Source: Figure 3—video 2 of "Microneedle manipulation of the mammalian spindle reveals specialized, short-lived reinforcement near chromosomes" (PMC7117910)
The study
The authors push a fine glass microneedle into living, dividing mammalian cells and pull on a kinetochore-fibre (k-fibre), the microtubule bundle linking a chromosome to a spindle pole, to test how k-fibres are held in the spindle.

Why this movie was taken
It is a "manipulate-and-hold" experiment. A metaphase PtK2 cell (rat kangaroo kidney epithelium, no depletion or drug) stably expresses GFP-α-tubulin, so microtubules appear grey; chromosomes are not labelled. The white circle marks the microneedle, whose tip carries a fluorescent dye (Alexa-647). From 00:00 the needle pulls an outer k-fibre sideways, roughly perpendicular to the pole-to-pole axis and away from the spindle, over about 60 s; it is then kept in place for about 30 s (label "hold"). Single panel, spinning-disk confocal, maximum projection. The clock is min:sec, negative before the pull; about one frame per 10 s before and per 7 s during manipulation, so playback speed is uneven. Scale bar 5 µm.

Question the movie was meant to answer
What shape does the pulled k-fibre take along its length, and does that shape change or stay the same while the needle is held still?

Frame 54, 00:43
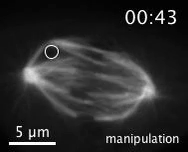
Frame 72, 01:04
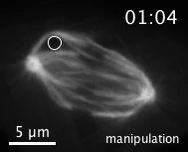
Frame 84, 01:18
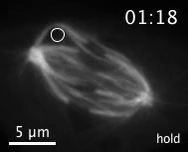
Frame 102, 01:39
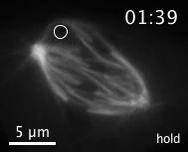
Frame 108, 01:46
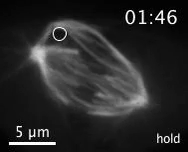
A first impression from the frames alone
A neighbouring k-fibre the needle is not hooking pivots at its pole and does not turn with the spindle. Seen: from 00:36 an inner bundle from the pulled pole splays toward the needle. By 01:11-01:18 it is a distinct bundle, and at 01:46 it is sharp with a blunt chromosome-side end. It lies almost along the original, pre-pull axis direction although the pole-to-pole axis has tilted by more than 20°, so it makes roughly a 20° angle with the axis. No collinear sister k-fibre is evident across the gap from its blunt end. Known: in PtK2 cells a pulled k-fibre pivots at the pole but is restrained near its kinetochore. Inference: this neighbour should have turned with the axis if it were anchored near chromosomes in the same way. Its chromosome may instead have been dragged or rotated by links to the pulled k-fibre, or its local crosslinks may have yielded. Restraint near chromosomes could then be uneven between neighbouring k-fibres, or chromosome linkage could carry load sideways. It may not be the same bundle in every frame, and the needle shaft may push it directly.

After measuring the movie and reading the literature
Neighbouring fibre splays early, then turns with spindle
In one dividing cell whose spindle was pulled sideways by a needle, the fibre next to the pulled one looked left behind, but from about 50 seconds it turned with the spindle; an earlier outward swing may be real or may be a different fibre coming into view, and the source paper already plots such a swing.

Limits first. The key test, whether the bundle seen after 00:36 is the one seen before the pull, cannot be made: there is one cell, 7 s sampling, no kinetochore label and a projection of at most three slices. If it is the same bundle, its image angle changes only from -8 to -5 deg while the axis turns 24 deg (slope 0.08 +/- 0.25, n = 14), as the reader said.

The time course nevertheless tells against a fibre left behind. When a needle drags one k-fibre, the whole spindle tilts, so angles must be read against the pole-to-pole axis. From 00:36 the neighbour stays 27-34 deg outside the axis; it turns 17 deg in the image for 18.8 deg of axis (slope 0.96 +/- 0.14, n = 9). From 00:50 the slope is 1.30 +/- 0.14 (n = 7). A fibre whose hold had yielded should fall further behind, not keep pace. In the last image it lies 18 deg from the axis, as reported, but that angle did not grow during the late tilt.

What remains is an early outward swing. Between 00:00 and 00:50 an inner peak at 8-14 deg outside the axis gives way to two, one reaching -34 deg. Intensity moves from the inner to the outer sector with a steady mean, which weakly favours splaying of what was there; a second bundle entering focus remains possible. The needle moves away from the bundle, so a direct push is unlikely. The mechanism is untested.

In the three other long-pull movies, 0 of 3 show a neighbour failing to turn: slopes 0.99 +/- 0.05 and 1.34 +/- 0.21, and in Figure 1 video 1 an inner fibre that shifts a few degrees outward and otherwise follows the axis. In this movie a second inner fibre lags slightly (0.75 +/- 0.07).

The source paper shows this cell in Figure 3H with only the hooked fibre traced. Its Figure 2-figure supplement 2B, another cell after rotation is removed, plots a neighbour swinging outward about its pole in 12 s; in Figure 2C the middle fibre barely moves. The authors infer weak, local coupling between neighbours. The early swing is thus of a kind already plotted. The follow-up passages I read concern the hooked fibre.

Conclusion: the bundle and its final angle are seen; 'does not turn' fails after 00:50 in the one cell; uneven restraint or chromosome linkage cannot be tested here. Low priority.

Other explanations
1. Left behind throughout because its chromosome-end anchorage yielded. Whole-pull slope 0.08 would fit if identity holds, but the time course does not: the angle gap opens by 00:50 and then stays or shrinks while the axis turns another 14 deg. About 5%.
2. Chromosome dragged by links to the pulled fibre, giving the early splay. Compatible with the direction of splay; chromosomes and kinetochores unlabelled, sister unassigned, so untestable. About 15%.
3. Direct push by needle or shaft. The needle is on the outer side and moves away, approaching at 90 deg to the coverslip; a push would drive the bundle inward. About 5%; adhesion or flow not excluded.
4. Different bundle or focus change. At most 3 slices 400 nm apart; brightness drops at 01:18-01:39 and partly recovers; summed sector intensity is steady through the splay, weakly against. About 40% for the early step.

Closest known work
PMC7117910 (source, opened) is nearest: Fig 2-figure supplement 2B shows the same kind of outward neighbour swing in the spindle frame; text calls neighbour coupling weak. What is left: a possibly larger splay over 50 s, kept during the hold, in 1 cell with uncertain identity.
PMC9642996 (opened by passages): model and perturbations of the hooked fibre's anchorage near kinetochores; no neighbour measurement in the passages returned.
PMC4728446 (not opened, abstract only): bridging fibres link sister k-fibres, not neighbours.

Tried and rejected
My first draft called the finding not real; the whole-pull slope of 0.08 and Fig 2-figure supplement 2B changed that to partly seen and already plotted. Distal line fits at 00:36, 00:43 and 00:50 were poor or on the wrong ridge (-17.7, +4.2, -9.0 deg) and are not used; later tangents are -5 to +8 deg, and +14 to +16 at the defocused 01:32 and 01:39. Sister pairing tried on background-subtracted images and not accepted; a bright end near (106,56) at 01:11 is roughly collinear but may be the hooked fibre's sister. Time points are treated as independent, so slope errors are optimistic. Sector intensities at 01:18 and 01:46 fall (mean 55, 46), with focus loss or the widening dark gap, and are not used for the split test.

